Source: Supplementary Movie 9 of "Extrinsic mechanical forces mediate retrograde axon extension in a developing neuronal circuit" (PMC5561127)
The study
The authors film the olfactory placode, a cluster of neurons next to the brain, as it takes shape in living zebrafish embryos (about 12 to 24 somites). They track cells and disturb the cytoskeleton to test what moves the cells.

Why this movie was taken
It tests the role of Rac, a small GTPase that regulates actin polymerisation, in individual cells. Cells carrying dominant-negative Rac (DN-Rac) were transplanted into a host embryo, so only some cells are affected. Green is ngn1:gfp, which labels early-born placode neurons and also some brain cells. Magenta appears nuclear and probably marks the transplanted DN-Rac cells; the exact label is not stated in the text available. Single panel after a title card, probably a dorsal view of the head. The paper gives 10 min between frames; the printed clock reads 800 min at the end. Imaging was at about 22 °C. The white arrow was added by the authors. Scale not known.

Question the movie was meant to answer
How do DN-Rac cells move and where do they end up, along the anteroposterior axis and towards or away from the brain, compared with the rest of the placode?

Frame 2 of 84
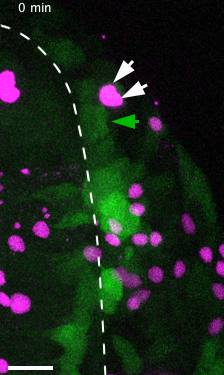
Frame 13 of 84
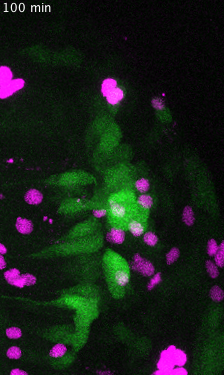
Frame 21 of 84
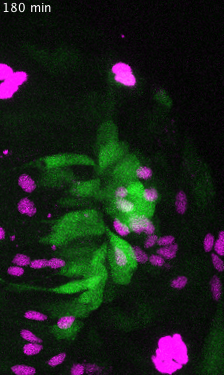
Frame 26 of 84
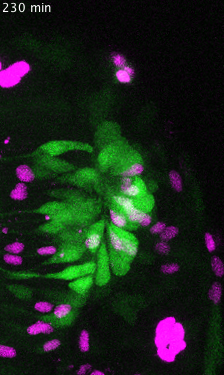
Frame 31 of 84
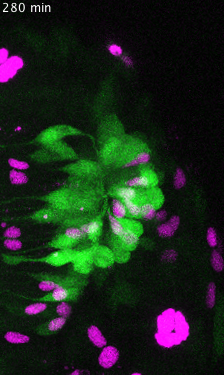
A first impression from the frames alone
Strongly labelled donor cells sit in tight clumps while weakly labelled donor cells are dispersed. Frames: the strongest donor signal is mostly in three compact clumps, in brain, anterior placode and posterolateral tissue. Most weaker donor nuclei are scattered singly and mix with host cells. Established: DN-Rac can alter cell-cell adhesion as well as protrusion. Inference: a high dose might make cells sort out or fail to disperse in any tissue, so the anterior cells could be stranded by homotypic adhesion rather than by loss of migration alone. Shared clonal origin, a separate bright donor population, depth and display saturation are alternatives.

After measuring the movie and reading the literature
Brightest donor cells group; cause untested
In one embryo most of the brightest transplanted cells sit in three tight groups, but no matched control shows that blocking Rac causes this, and related cells staying together is the simpler reading.

The decisive tests could not be run. There is no dose-matched control graft, no DN-Rac measurement per cell, no 3D contact map and no lineage. What follows separates the pattern, which is seen, from its cause, which is not tested.

The study grafts cells carrying dominant-negative Rac and asks where they go. The first reader saw the brightest donors in clumps and proposed that a high dose makes cells cohere.

The bright groups are there. At frame 83, 8 of 9 saturated segments lie in three groups, in brain, anterior placode and posterolateral tissue, and brightness is bimodal. A neighbour test favours grouping in 7 of 16 usable frames, and in 5 of 8 late frames. It fails in five earlier frames because saturation merges nuclei, and in four others (f38, f60, f76, f81) it does not reach significance. The true sample is three groups in one embryo.

The second half of the observation, that dim cells are dispersed, is mixed. Bright nuclei have more donor neighbours in 7 of 8 late frames, but the values are nearly equal in three of those and reversed at frame 76. Many dim donors crowd together in placode and brain.

There is one clear exception. A bright elongated body leaves the posterior group at frames 53-55, moving about 27 um in 20 minutes, and a bright body then passes through the placode to its lateral edge. Fragments appear nearby. It could be a donor cell, a dying cell or a phagocyte carrying debris.

For cause, I favour related cells or grafted patches that inherited more mRNA, about 60%. Both mRNAs were injected at the one-cell stage and cells were moved at sphere stage. Movie 5, without DN-Rac, also has one group of very bright placode cells moving together. This evidence is limited: other bright cells are separate at its start and one appears to join the group later, so it need not be a clone, and it is not a graft. It does show that bright cells can group without DN-Rac.

Dose-dependent adhesion remains possible, about 15%. Rac1(N17) raises aggregation in cultured carcinoma cells, and the authors suggest an adhesion role. But their pooled DN-Rac cells scatter more than controls on both axes (Fig. 5d). Neither that figure nor Supplementary Fig. 10 measures brightness or neighbours.

What remains is a caution about this example: both arrowed cells belong to one bright group, and I saw no dim donor beside them at that anterior position for comparison. Dose, kinship and position cannot be separated here.

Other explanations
1. High DN-Rac raises cell-cell adhesion or blocks dispersal (about 15%). FOR: Rac1(N17) raises E-cadherin complexes and aggregation in PANC-1 cells; authors suggest Rac acts through adhesion. AGAINST: bright grouping also seen without DN-Rac (1 group); 1 bright body leaves; pooled DN-Rac donors scatter MORE than controls on both axes, though that does not measure neighbours or dose. Untested: RFP as a dose proxy, cadherin.
2. Unhealthy or dying aggregate (about 15%, posterior group only). FOR: round fragments from f53; main area 1106 px at f50, 788 at f56. AGAINST: area is 872 at f58 and 877 at f64, so part of the fall is dimming or thresholding; the other 2 groups do not fragment.
3. Display, depth or projection alone (about 5%). FOR: saturation and depth change apparent label. AGAINST: groups persist over 800 min in separate tissues.
4. Separate bright donor embryo (about 5%): not excluded; number of donors per host was not found in the passages read.
The mobile body could be a donor cell, a dying cell or a phagocyte with debris; not settled.

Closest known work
Nearest opened: PMC5561127 (source, opened): same movie; reports stranding and suggests adhesion, but to explain wider lateral scatter. Left as new: only the descriptive note that the brightest donors, including both arrowed cells, are grouped. PMC2745413 (opened, passages): Rac1(N17) increases E-cadherin complexes and aggregation; same direction as the proposed mechanism, but cultured carcinoma clones, no embryo. PMC4339552 (opened, passages): zebrafish cells lacking Sin1, upstream of Rac1, lose protrusions but migrate at normal pace in a wild-type host; no clumping test. PMC7609436 (opened, passages): Pcdh18a and E-cadherin make cohesive zebrafish mesoderm groups; no Rac dose test. Searches 27-29, 31-34, 39 returned no title or opening on brightness-dependent DN-Rac clumping; open papers only.

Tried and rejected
Early-frame neighbour tests: saturated clumps merge (f9, f13, f21, f26, f31) and frame 3 includes the scale bar. Nuclear size: saturation enlarges bright objects. Anterior up-and-down path as migration: other groups share it. Drift correction: nearest-neighbour median also follows converging placode cells, so no corrected speeds. Division as cause of the anterior count: no mitosis seen. Movies 1, 4, 8 as controls: not matched. My first claim that dim cells are about as crowded as bright ones rested on f81 and f83; all 8 late frames are now given and are mixed.

